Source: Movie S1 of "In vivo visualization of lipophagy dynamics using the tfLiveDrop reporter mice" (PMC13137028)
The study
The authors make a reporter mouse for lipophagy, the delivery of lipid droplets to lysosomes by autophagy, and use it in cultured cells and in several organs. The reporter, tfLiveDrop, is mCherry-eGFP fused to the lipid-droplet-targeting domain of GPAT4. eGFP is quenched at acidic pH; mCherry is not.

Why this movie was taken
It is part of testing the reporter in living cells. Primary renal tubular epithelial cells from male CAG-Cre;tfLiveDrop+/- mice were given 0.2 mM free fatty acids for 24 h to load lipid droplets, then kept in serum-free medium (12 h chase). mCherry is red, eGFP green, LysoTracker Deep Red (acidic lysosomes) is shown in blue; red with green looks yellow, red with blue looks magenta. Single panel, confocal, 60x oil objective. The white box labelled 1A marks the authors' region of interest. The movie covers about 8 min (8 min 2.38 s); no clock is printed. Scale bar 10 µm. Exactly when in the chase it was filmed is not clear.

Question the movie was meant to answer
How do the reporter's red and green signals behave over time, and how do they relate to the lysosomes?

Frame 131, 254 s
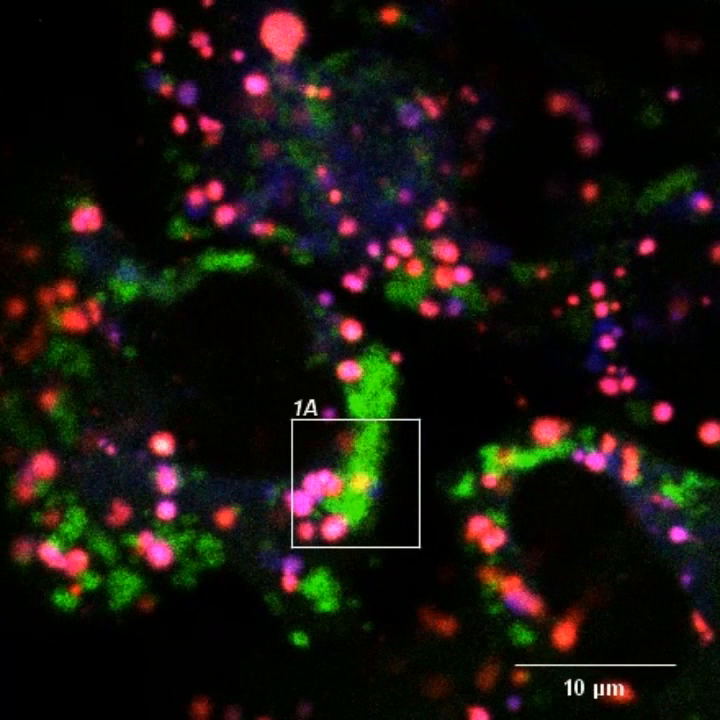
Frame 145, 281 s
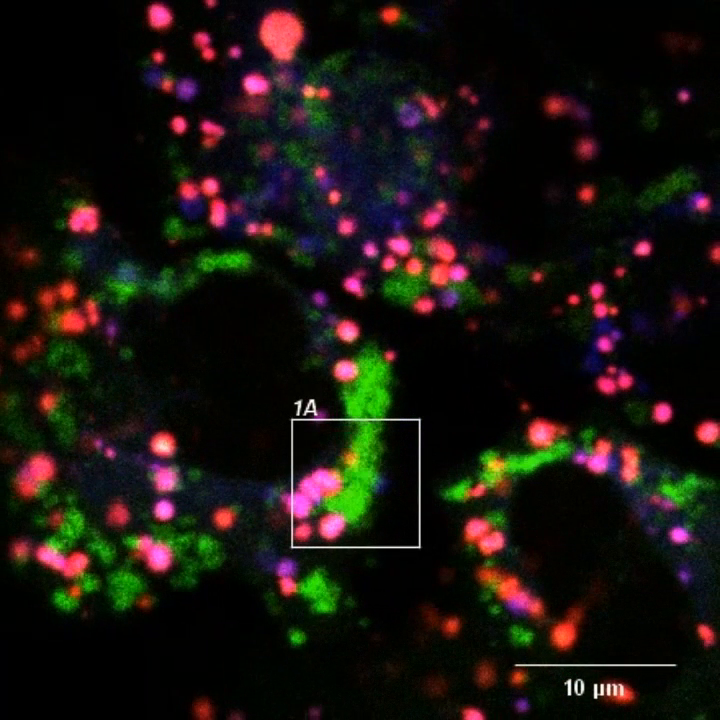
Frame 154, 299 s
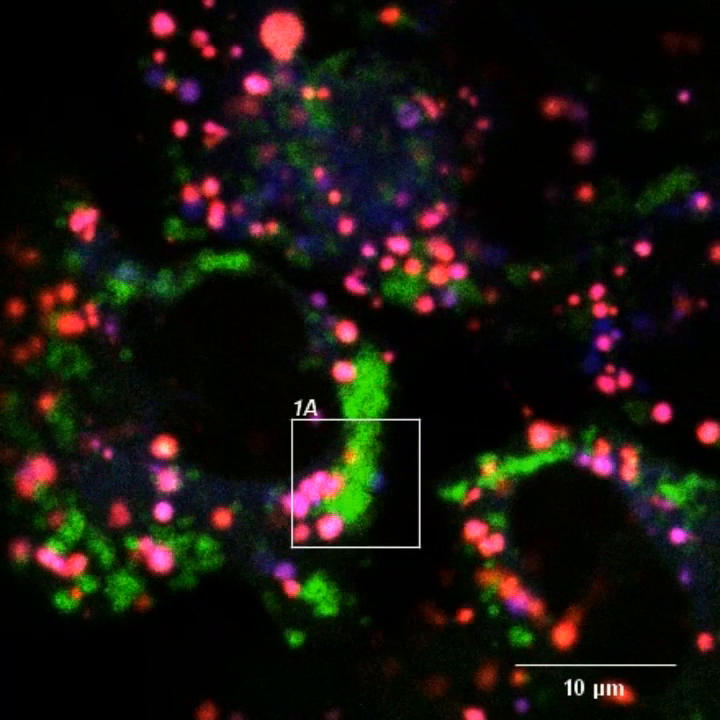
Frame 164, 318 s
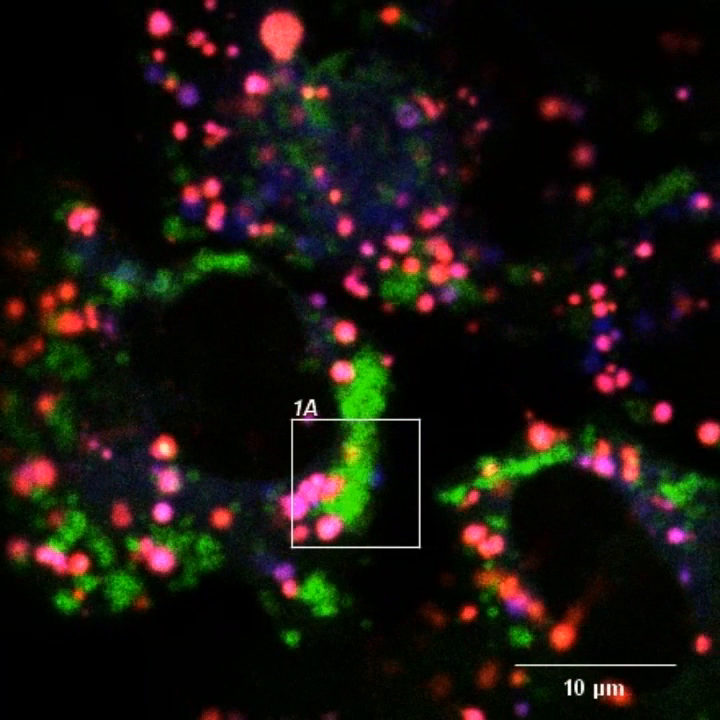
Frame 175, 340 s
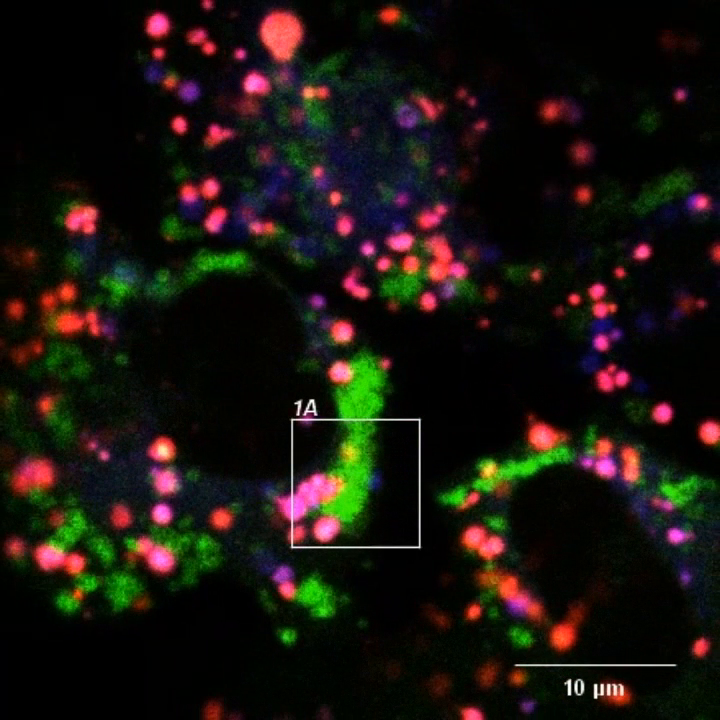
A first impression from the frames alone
The one candidate delivery may be a lost identity: the docked spot could have become the 'second spot'. Seen: at 254-262 s two structures lie close together. One is a spot with mCherry and bright eGFP touching the end lysosome; the other is a fainter mCherry disc about 2 µm further along the inner edge. At 275 s only one spot with both signals remains, between the two earlier positions. My notes assigned it to the faint disc (about 0.7-0.8 µm away), so the docked spot counted as vanished. The docked spot is only about 1.3 µm away, within the steps seen elsewhere, and the image refreshes only about every 20 s. Inference: if the docked spot moved and the faint disc left the plane, eGFP was never quenched and the movie's best lipophagy event disappears. The kymograph shows the faint disc brightening and nearing the droplets just before the change, so the original reading is still favoured, but not strongly.

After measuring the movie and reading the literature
The docked droplet was probably not mistaken
In the one event filmed, a spot that docks on a lysosome and then seems to vanish was probably not confused with a neighbouring spot, but with one image every 19 s and saturated red the movie still does not show that its green signal was switched off inside the lysosome.

In this kidney cell a spot with red and green signal meets a lysosome and seems to disappear. Was it really the dot that next appears beside the droplet cluster? This is one event in one movie, with one plane, one image per 19.3 s and saturated red at the lysosome, so the decisive test, red gained as green is lost, cannot be run.

The observation is correct. In k12 there is a bright spot and, about 2.7 µm away, a faint red disc. In k13 the spot is a finger on the lysosome tip. In k14 there is one free dot, 0.75 µm from the disc's last position and about 1.4 µm from the docked spot. Distance does not decide it: this spot had already moved 1.52 µm in one interval.

Appearance favours the disc. Its red peak climbs 110, 177, 216, 227 and later fades, with area 0, 68, 124, 136, 128, 118, 3. The spot kept 205-284 px over 13 images. A swap needs it to halve, as 3 of 609 comparable puncta did in one interval, while the brightening disc suddenly disappears, as 0 of 368 did.

The lysosome tip helps less than I first thought. Its red area, steady at 604 ± 7 px, is 31% larger at contact (0 of 22 control windows match), only 10% larger at k14 (3 of 22 match), then 18-33% larger (0-2 of 22 match). From k15 a red outgrowth coexists with the dot. At k14, the critical image, the finger is absent and the tip profile is at its pre-docking value, which counts against my reading.

I put the original assignment at 88% and a swap at 10%.

The quenching claim is not rescued. Green at the contact site is 176 at k13, 145 at k14, 149 before docking, and then 156, 164, 192. The cluster is moving into the same place. Nor is it established that spot or dot carried eGFP of its own: centre and surroundings are equal for the dot at k14-k15 (161/164, 183/186) and inconsistent for the spot. Seen: contact, one image without the finger, later outgrowth. Untested: fusion, quenching, withdrawal.

The paper makes the same assignment. Fig 1K shows 4:11 and 4:49, not the contact image at 4:30 nor anything later. The passages and supplement texts read contain no trace of the event. Fig 1L-M support lipophagy in the population, which this does not challenge.

The suspected lost identity is thus probably not real; what remains is a limit on one figure panel.

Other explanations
1. Identity swap (docked spot became the dot, disc left the plane), ~10%. For: the spot moved 1.52 µm in one earlier interval; the k14 tip profile equals its pre-docking value; fitted peak amplitudes are similar (229 and 235). Against: area halving 3 of 609 and sudden fading 0 of 368, needed together; and the outgrowth that returns needs another source.

2. Neither link holds (a new object from another plane), ~2%. Not excluded at one plane and 19.3 s.

GIVEN THE ORIGINAL LINK, what became of the spot (conditional odds, inference; mechanism untested):
2a. Docking, brief withdrawal or focus change at k14, then renewed contact, ~40%. For: the outgrowth at k15-k18. Against: control windows show that some such growth occurs elsewhere; its green cannot be separated from the cluster.
2b. Fusion and quenching, as the authors say, ~40%. For: green at x=344/348 falls from 176/189 (k13) to 145/152 (k14). Against: 145 is also the pre-docking level, and the k14 gain in red is within control range.
2c. The spot left the plane at k14, ~20%.

3. Display or compression artefact as the cause of the event: unlikely. The change falls at a real image boundary (jumps 4.3-5.1 grey levels, median 0.18); control blob areas are stable on median.

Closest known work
PMC13137028 (source; keyword passages and Fig 1 opened): same event and same assignment; differs in treating quenching as shown, with no identity, own-eGFP or saturation check.

PMC12642657 (HRS in hepatocyte lipid droplet breakdown; opened, keyword passage only): nearest other paper opened. It shares live imaging of a pH-sensitive green/red reporter, there a CD63 lysosomal one; it does not treat the identity of a docked droplet in the passage read.

PMC11124685 (ethanol, Rab5, droplet-lysosome contact; abstract opening only): background on contact and direct engulfment.

PMC4892463 (particle detection and linking; abstract opening only): general linking of particles.

Left as new: no biology, only a check of one figure panel. My few searches found no paper on this ambiguity.

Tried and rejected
- Step size as the deciding test: rejected; the spot itself makes a 1.52 µm step and mutual-nearest linking is biased to small steps.
- Gaussian fits with a sloped background: unstable. Bounded fits hit the width limit for 7 of 8 spot images, so integrated intensity and spot width were not used.
- First lysosome-area measurement: its window let the dot leak in; redone with registration.
- First control for tip growth: compared whole, unregistered blobs with a partial, registered tip, which is not like for like. Replaced by 22 registered windows of fixed size, which weakened the tip evidence. Control baselines vary more than the tip's: only 6 of 22 have SD under 3%.
- Integrated mCherry gain: not measurable, red is saturated.
- Local green excess as proof of the spot's own eGFP: inconsistent (center above ring at k5-k8 and k12, below or equal at k3-k4 and k9-k11), a check.
- LysoTracker fading late in the movie: 'red-not-lysosome' area not relied on.

